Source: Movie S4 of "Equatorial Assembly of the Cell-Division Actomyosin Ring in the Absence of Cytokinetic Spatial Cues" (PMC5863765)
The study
The authors enzymatically remove the cell wall of Schizosaccharomyces pombe to make rounded spheroplasts, and ask what determines where the actomyosin ring is placed when the known positioning cues are missing.

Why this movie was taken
To test an actin drug. All cells are mid1-18 tea1Δ spheroplasts, imaged at 36°C to inactivate Mid1-18 and kept in 2-deoxyglucose to inhibit wall regrowth. Green is LifeAct-EGFP (actin filaments); red is mCherry-Atb2 (alpha-tubulin, used to judge cell-cycle stage). Three stacked panels: top, DMSO (solvent control); middle and bottom, two examples in 10 µM swinholide-A, a compound reported to sever actin filaments. The printed R/S labels are the authors' sorting of the drug examples by a size measurement; describe each panel on its own evidence. Spinning-disk confocal, maximum-intensity projections of 0.5 µm Z-steps. The printed clock runs from 0 to 17 min over 17 frames; the exact interval is not stated. Scale bar 5 µm.

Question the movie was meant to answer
How is actin organised over time in these spheroplasts, and does swinholide-A change the position or size of any structure formed?

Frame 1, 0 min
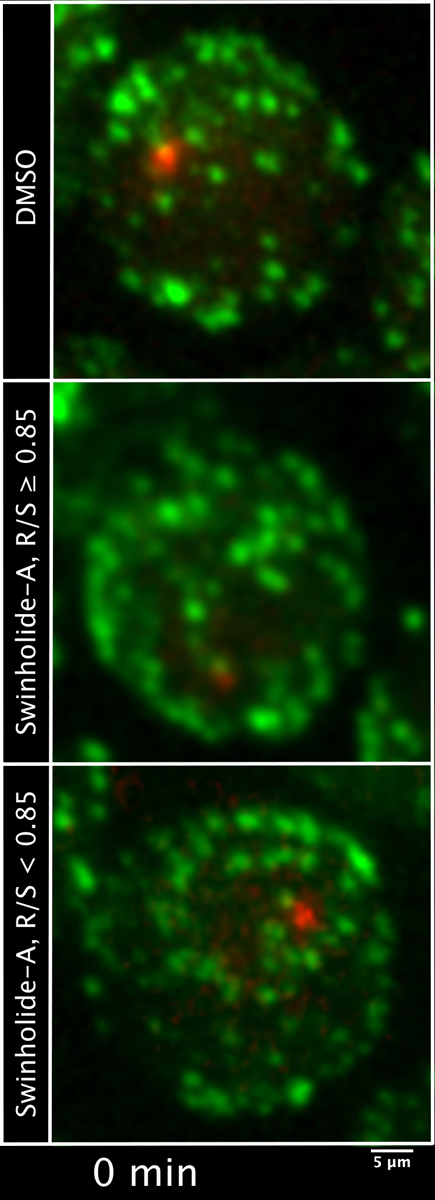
Each of these fission yeast cells has lost its wall and rounded up, and must build its division ring without its usual landmarks. In walled cells, Mid1 leaves the nucleus and anchors ring-precursor nodes at the cell middle, while Tea1-dependent signals keep rings away from the tips. The formin Cdc12 then nucleates filaments that myosin II gathers into a ring. Here Mid1 is inactivated by heat, Tea1 is absent and there are no true tips, so any ring must be placed by something else, perhaps cell shape or the actin network itself. Swinholide-A tests whether filament integrity matters.

All three cells appear to be at or near mitotic entry: mCherry-Atb2 is concentrated in one compact focus, probably a short spindle, over a diffuse haze, with no long interphase microtubules. LifeAct marks mostly puncta around the cortex, most likely Arp2/3-nucleated endocytic patches; those seemingly inside the cells may lie on the upper or lower surface, because this is a projection. No ring or clear long cable is resolved. Both swinholide cells still hold abundant patches, so the drug has not eliminated filamentous actin. Some patches merge into short cortical stretches, notably in the R/S ≥ 0.85 cell, but one frame cannot show whether these are ring precursors.

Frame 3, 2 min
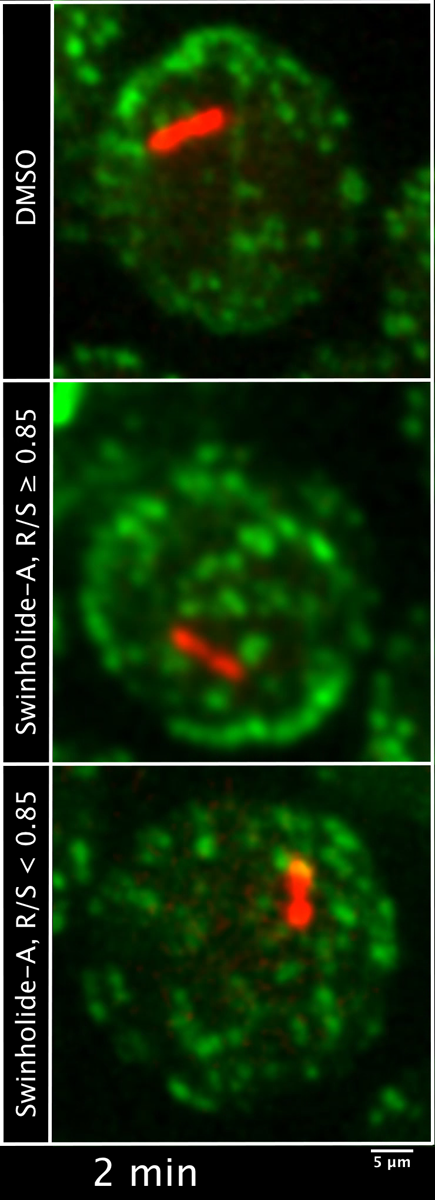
All three cells have now entered mitosis, confirming the earlier suspicion. Within two minutes mCherry-Atb2 extends from a single focus into a bar, as the separating spindle pole bodies assemble a bipolar spindle. The R/S < 0.85 spindle is shorter and two-lobed, either at an earlier stage or tilted in the projection. Swinholide-A has therefore not blocked spindle assembly. The DMSO spindle also swings round as it lengthens, so its axis is not yet fixed.

Cortical actin is still reorganising. In DMSO, patches look dimmer, one side of the cortex carries a more continuous band, and a faint thin line crosses the cell near its middle. The line could be a formin-made cable or an early ring seen edge-on, but it runs beside one spindle end rather than bisecting the spindle. The R/S ≥ 0.85 cell shows a long, smooth arc where separate patches lay a minute earlier. Similar stretches came and went elsewhere, so it may not last. The R/S < 0.85 cell keeps scattered patches, with no ring resolved.

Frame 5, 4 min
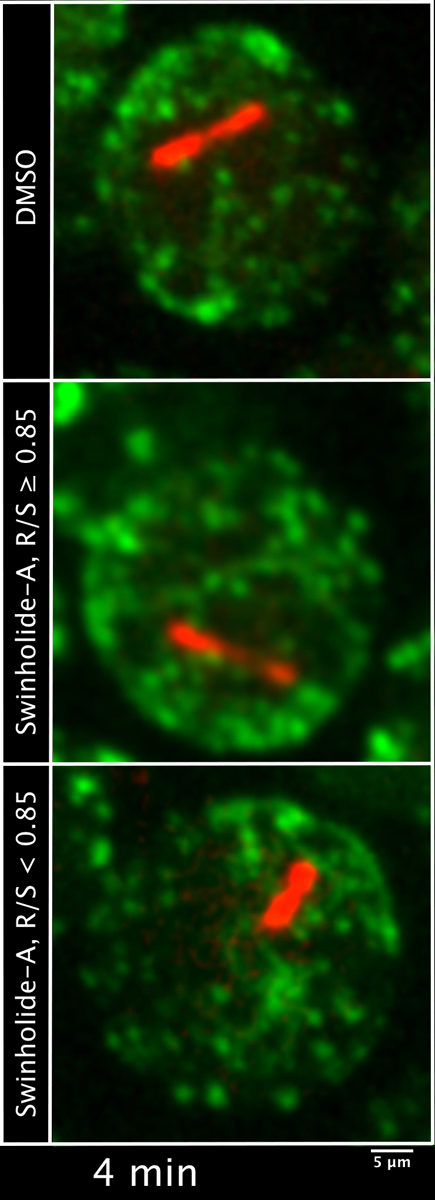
The spindles keep elongating as the poles are pushed apart, probably by sliding of antiparallel microtubules. The DMSO and R/S ≥ 0.85 spindles are now roughly one and a half times their earlier length, with mCherry-Atb2 thinner or dimmer between the ends, which fits a move toward anaphase, although chromosomes are not labelled. The R/S < 0.85 spindle also lengthens but stays short and thick, so this cell is probably earlier in mitosis. The DMSO spindle swings one way and back, still without a fixed axis.

Actin remains dynamic and no ring is resolved. The smooth arc in the R/S ≥ 0.85 cell broke into patches within a minute, so it was not a stable ring precursor; a faint strand now crosses that cell. The R/S < 0.85 cell newly shows a thin cortical arc near its spindle and a mesh-like cluster near its middle, possibly formin-made filaments being gathered by myosin II. The DMSO midline strand was lost, and only a vague streak has returned. Extended actin structures therefore still appear under swinholide-A.

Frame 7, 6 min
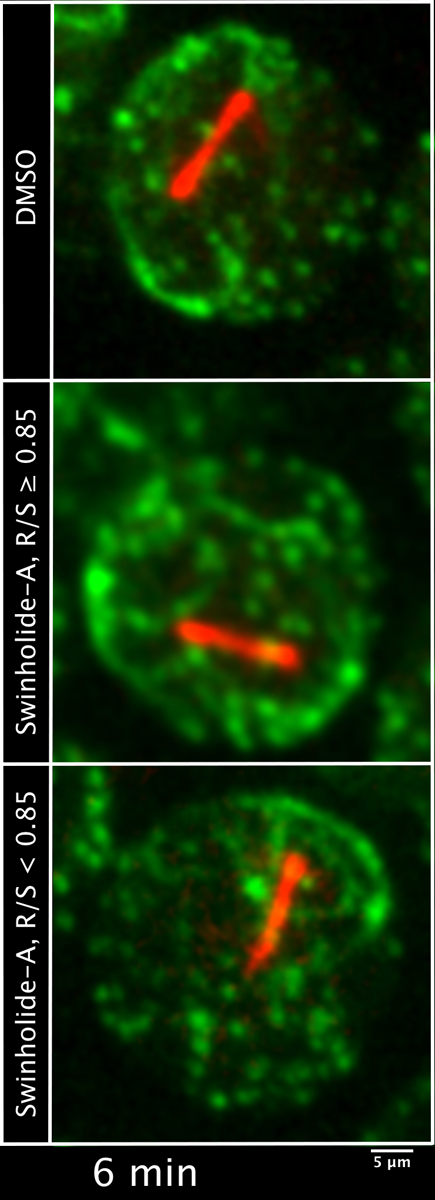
All three cells are now bundling cortical actin into longer filament arrays, while their spindles reach similar projected lengths. In the R/S < 0.85 cell, the arc near the spindle has persisted and strengthened since 4 min. Thinner strands now join its two ends, so together they outline a small closed area about one-third of the cell's width, over one spindle end, while the central mesh has dispersed. This is the best ring-precursor candidate so far, perhaps formin-made filaments being zippered by myosin II, and it forms under swinholide-A, off to one side. The DMSO cortex also turns from patchy to smooth along one side; a strand hooks inward from it, and another faint strand arches across the cell, more distinct than any background line earlier. The R/S ≥ 0.85 cell gains cortical bundles and a strand across the cell, away from its spindle. No closed ring is resolved in the DMSO or R/S ≥ 0.85 cell.

The R/S < 0.85 spindle lengthens and thins markedly, mostly in the last minute, though untilting could contribute. The other two hold their length and their mid-spindle tubulin has filled in, so my suggestion that they were approaching anaphase was premature; a metaphase-like plateau fits better.

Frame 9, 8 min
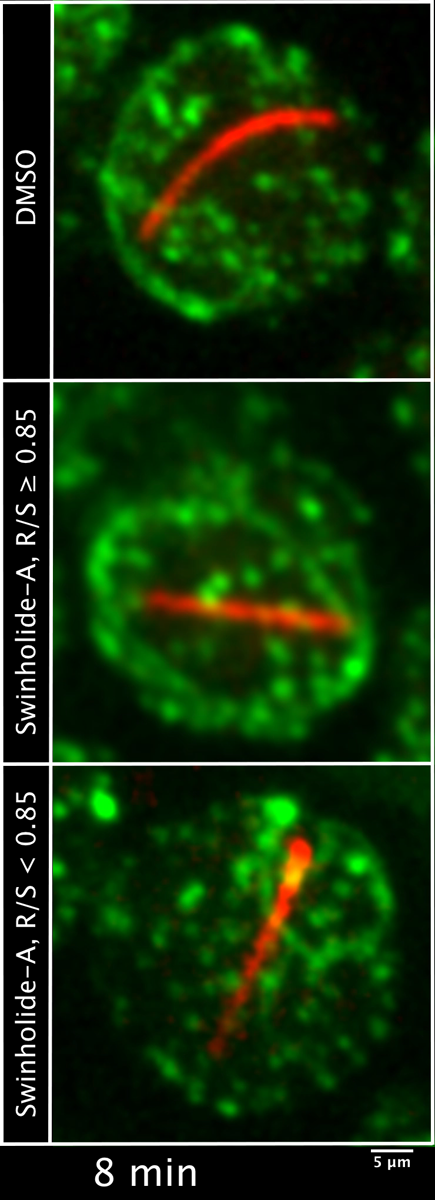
All three cells are in anaphase B: each spindle becomes about 1.5 to 1.7 times longer in two minutes, as antiparallel microtubules probably slide apart and grow. This ends the plateau in the DMSO and R/S ≥ 0.85 cells; the R/S < 0.85 spindle, which showed no clear plateau, had begun lengthening a minute earlier. The DMSO spindle is straight at 7 min but bowed by 8 min, suggesting that its ends meet resistance, perhaps from the nuclear envelope or cortex. Swinholide-A has not prevented elongation.

Actin is consolidating differently in each cell. In the R/S ≥ 0.85 cell, cortical bundles join into a broad, nearly continuous loop around the projected spindle. Its upper side runs inside outlying patches, so it may be a large ring seen obliquely rather than the cell outline. In the R/S < 0.85 cell, the outer arc becomes a chain of bright patches by 7 min, but the enclosed area does not disappear: strands bound a larger loop on the same side, nearly continuous at 7 and 8 min and less than half the cell's width. It lies over one spindle end, and a tail of actin leaves its base. The precursor has thus probably been remodelled rather than lost, and could be a small off-centre ring. DMSO regains a smooth one-sided band, but the strand arching across that cell fades at 8 min, so no closed ring is resolved.

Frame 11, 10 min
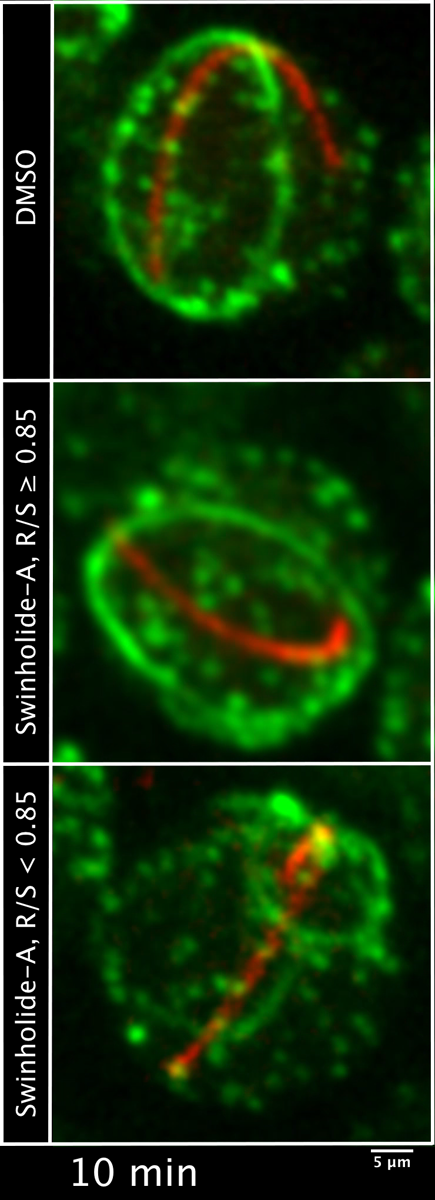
The DMSO cell now has a nearly complete division ring. Between 8 and 10 min a strand returns across the cell, brightens and joins the one-sided cortical band, which was therefore probably the ring's near flank. It follows roughly the path of the fainter strand seen at 6 to 7 min, so this flank was probably tried, lost and rebuilt rather than started afresh. The patches beyond it show that this is a large ring viewed obliquely, spanning about nine-tenths of the cell's diameter; myosin II is probably packing formin-made filaments into it.

Under swinholide-A, the R/S ≥ 0.85 loop also persists and tightens into a smooth ellipse of the same relative size, except for one broad, patchy sector still to be compacted. The R/S < 0.85 loop survives too, brighter but ragged, at less than half its cell's diameter and beside a spindle end. The actin tail from its base has grown alongside the spindle and, by 10 min, curves toward the opposite cortex, as if a second, larger arc were being tried. Here the drug accompanies a smaller, off-centre structure, but one cell cannot establish cause.

Anaphase B continues in all three. The DMSO spindle bends into an arch and the R/S ≥ 0.85 spindle bows with a hooked end, supporting resistance at the cortex.

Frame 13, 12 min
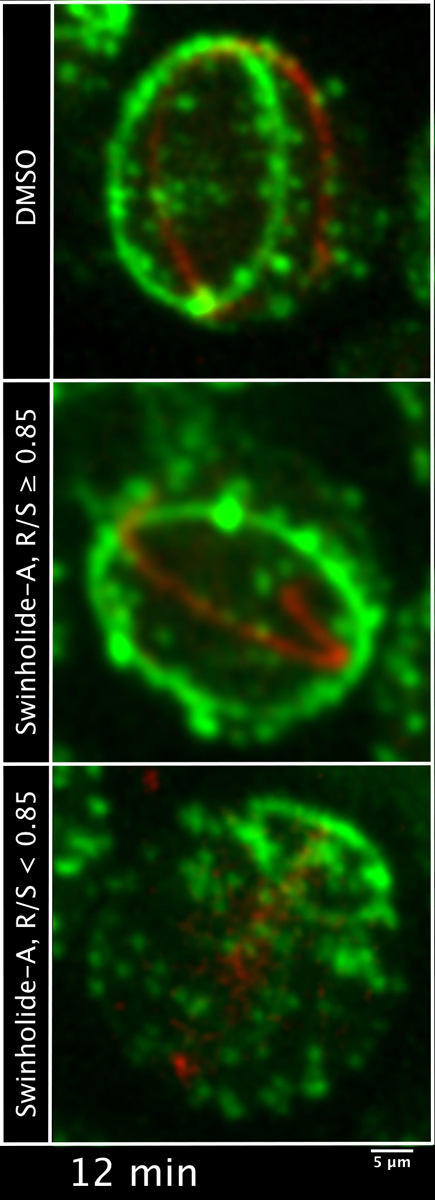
The DMSO and R/S ≥ 0.85 cells are compacting actin into large, cortex-spanning rings, probably as myosin II gathers the remaining filaments. Part of the DMSO ring's far flank thins at 11 min, then fills in, so the ring is now continuous and more even. The R/S ≥ 0.85 ring draws in its broad sector, but its smooth upper side becomes lumpy, with bright foci. Neither ring has clearly constricted: the DMSO long axis is only about one-twentieth shorter than at 10 min, and the other is unchanged.

In the R/S < 0.85 cell, actin keeps concentrating in the small off-centre loop. Its outer arc strengthens at 11 min, and by 12 min its thinner inner side can be followed too, so the loop is now essentially closed. It also looks flatter: its short axis drops by about one-quarter while its long axis holds, which fits tilting or sliding around the cortex better than constriction. The tail along the spindle fades, so the larger arc it suggested did not develop.

That cell's spindle breaks down between 11 and 12 min, leaving speckled mCherry-Atb2 and one polar spot, consistent with mitotic exit. The other two spindles still elongate, one curving around the DMSO cortex, the other folding into a hairpin, so the cortex probably confines them.

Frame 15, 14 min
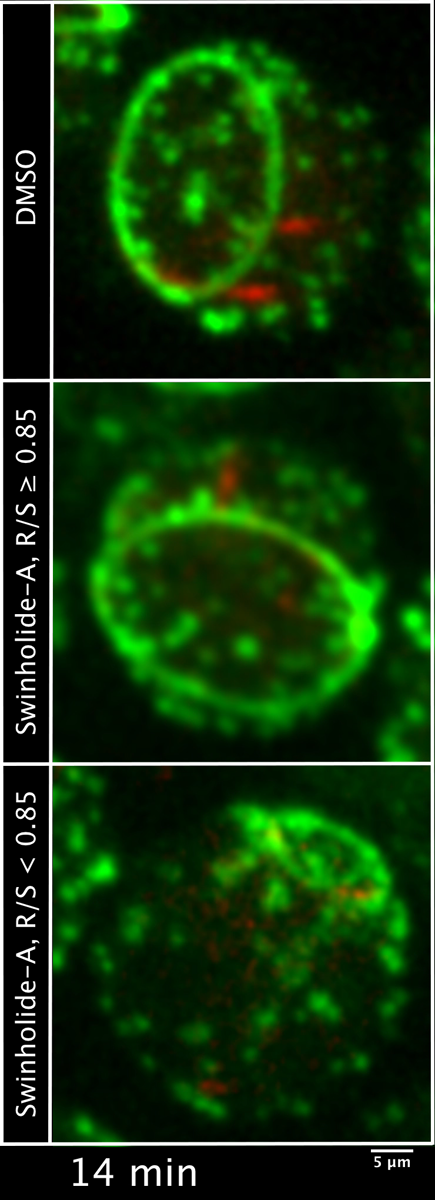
The DMSO and R/S ≥ 0.85 cells are now leaving mitosis, one to two minutes after the R/S < 0.85 cell. Their long spindles fade at 13 min and are gone by 14 min. The DMSO cell keeps two bright mCherry-Atb2 bars, one continuing as a longer tract along the ring's edge, and the R/S ≥ 0.85 cell keeps one; these are probably microtubules at or near former poles. Both DMSO bars lie beyond the same ring flank, so this ring may not separate the two poles, though the projection leaves that unsure.

Both large rings mature into thinner, more even bands, and the R/S ≥ 0.85 ring loses most of its lumps except one bright sector. The DMSO ring has begun to shrink: its long axis falls by nearly one-tenth in two minutes. Tilt alone would not shorten the long axis of a circular ring, so this suggests early myosin-driven constriction, sliding toward a narrower part of the cell, or both. The R/S ≥ 0.85 ring shrinks by only about 3%, too little to call.

In the R/S < 0.85 cell, the off-centre loop is clearest at 13 min, a continuous flattened ring with a strand across it, then becomes uneven and gappy along its inner side by 14 min. Its long axis has hardly changed, so it is losing integrity without clear constriction. Swinholide-A still permits closure at either size.

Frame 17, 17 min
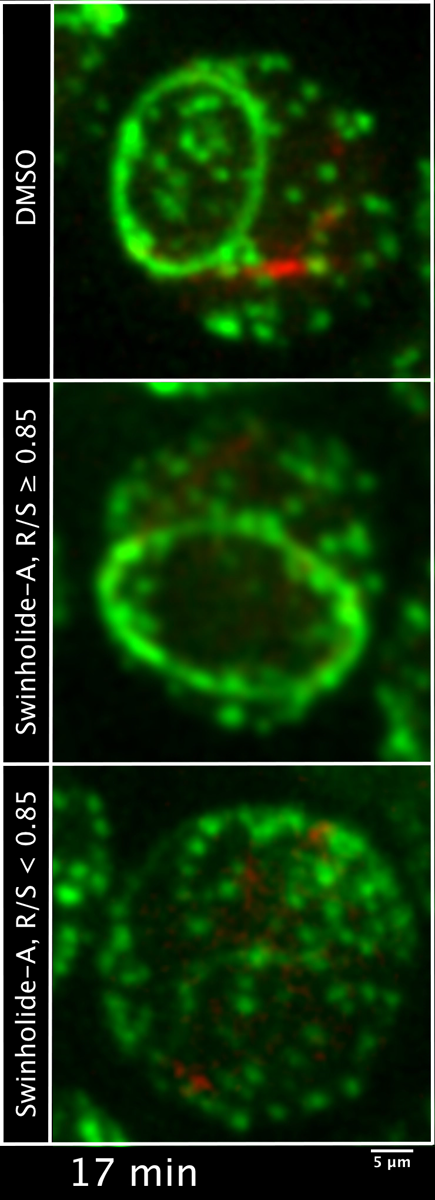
The DMSO ring is now constricting, probably as myosin II slides and shortens its actin bundles. Between 14 and 17 min its long axis shrinks by nearly one-fifth and its short axis by about one-tenth, while the cell keeps its diameter and shows no clear furrow. Tilt alone would not explain this. The ring may also be sliding toward the narrower cap on its side, as rings in other fission yeast spheroplasts slide along the membrane while contracting [PMC5077295]. The R/S ≥ 0.85 ring stays closed and loses about one-tenth of its perimeter, with both axes shorter, so it too is probably starting to constrict; its bright sector evens out.

The R/S < 0.85 cell instead loses its off-centre loop by 15 min, leaving patches and short strands there. The excess of actin on that side falls but is not gone by 17 min. The loop apparently came apart rather than constricting to completion. A faint strand near the cell middle is too weak to call a new ring.

In DMSO, mCherry-Atb2 still forms a tract beyond the ring, and in the R/S ≥ 0.85 cell thin microtubule lines now follow parts of the ring. In walled cells a post-anaphase microtubule array grows from sites on the ring [PMC10047812], so these may be its counterpart, or simply regrowing microtubules. Swinholide-A thus accompanied two different outcomes here, and two cells cannot say why.

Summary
Wall-less fission yeast without Mid1 or Tea1 function still build division rings, probably as myosin II gathers formin-made filaments along the cortex. At 0 min actin sits mainly in patches, and all three cells enter mitosis by 2 min. Bundles and arcs come and go from 1 to 7 min, and spindles become about 1.5 to 1.7 times longer from 6 to 8 min while actin consolidates. The DMSO cell shows a faint strand at 6 to 7 min near its future far flank, loses it at 8 min, and completes a large ring between 10 and 12 min. The R/S ≥ 0.85 drug cell forms a similarly large loop from 8 min, which becomes smooth and even by 17 min. Both span about nine-tenths of the cell's diameter. The R/S < 0.85 drug cell outlines a small area with strands at 6 min and keeps an off-centre loop, under half the cell's diameter, from 7 to 14 min. That loop is continuous at 12 to 13 min and gone by 15 min. Spindles break down by 12 min in this cell and by 14 min in the others. From 12 to 17 min the DMSO ring's long axis shrinks by about one-quarter, with no clear furrow. The R/S ≥ 0.85 ring shrinks later and less, by about one-tenth.

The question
Partly answered. The movie clearly shows actin going from patches (0 min) through unstable bundles (4 min) to loops (7 to 8 min) and rings (12 min); patches are present throughout. Swinholide-A did not prevent ring assembly: the R/S ≥ 0.85 cell resembles DMSO in ring size and position. The R/S < 0.85 cell shows a smaller, off-centre ring that assembles slowly from 6 min and falls apart soon after closing. The paper's companion movie shows the drug breaking up isolated actin filaments within about three minutes while DMSO filaments persist. This fits the idea that long, stiff filaments favour the widest circumference and that severed filaments tolerate tighter curvature. However, the drug cells were sorted by size, DMSO has one cell, and filament length in cells is not measured. Cause and frequency need population data.

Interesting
1. Anaphase spindles bend into an arch (DMSO, 8 min) and a hairpin (R/S ≥ 0.85, 12 min). Spindles also bend in the paper's movies without the drug, so this is not a drug effect. A rounded cell may be too short for its spindle, so both poles could end on one side of the ring. The bending is certain; missegregation is a guess. Test with labelled chromosomes, 3D tracking and spheroplasts of different sizes.

2. The small loop forms over one spindle end and disappears about three minutes after that spindle breaks down, with its long axis nearly constant up to 14 min. The spindle or nucleus might bias ring position, or the overlap could be chance or projection; the loss looks like disassembly rather than constriction, perhaps because tight rings shed bundles, as reported in contracting rings [PMC5077295]. Confidence is low. Test by displacing the nucleus, or by scoring many cells in 3D.

3. The DMSO ring shrinks without a visible furrow, perhaps sliding toward a narrower cap because little wall anchors it; another drug-free spheroplast of this paper also shrinks its ring to one side. Confidence is high for shrinkage and moderate for sliding. Test with a membrane marker and 3D ring tracking, comparing spheroplasts that can and cannot rebuild wall.

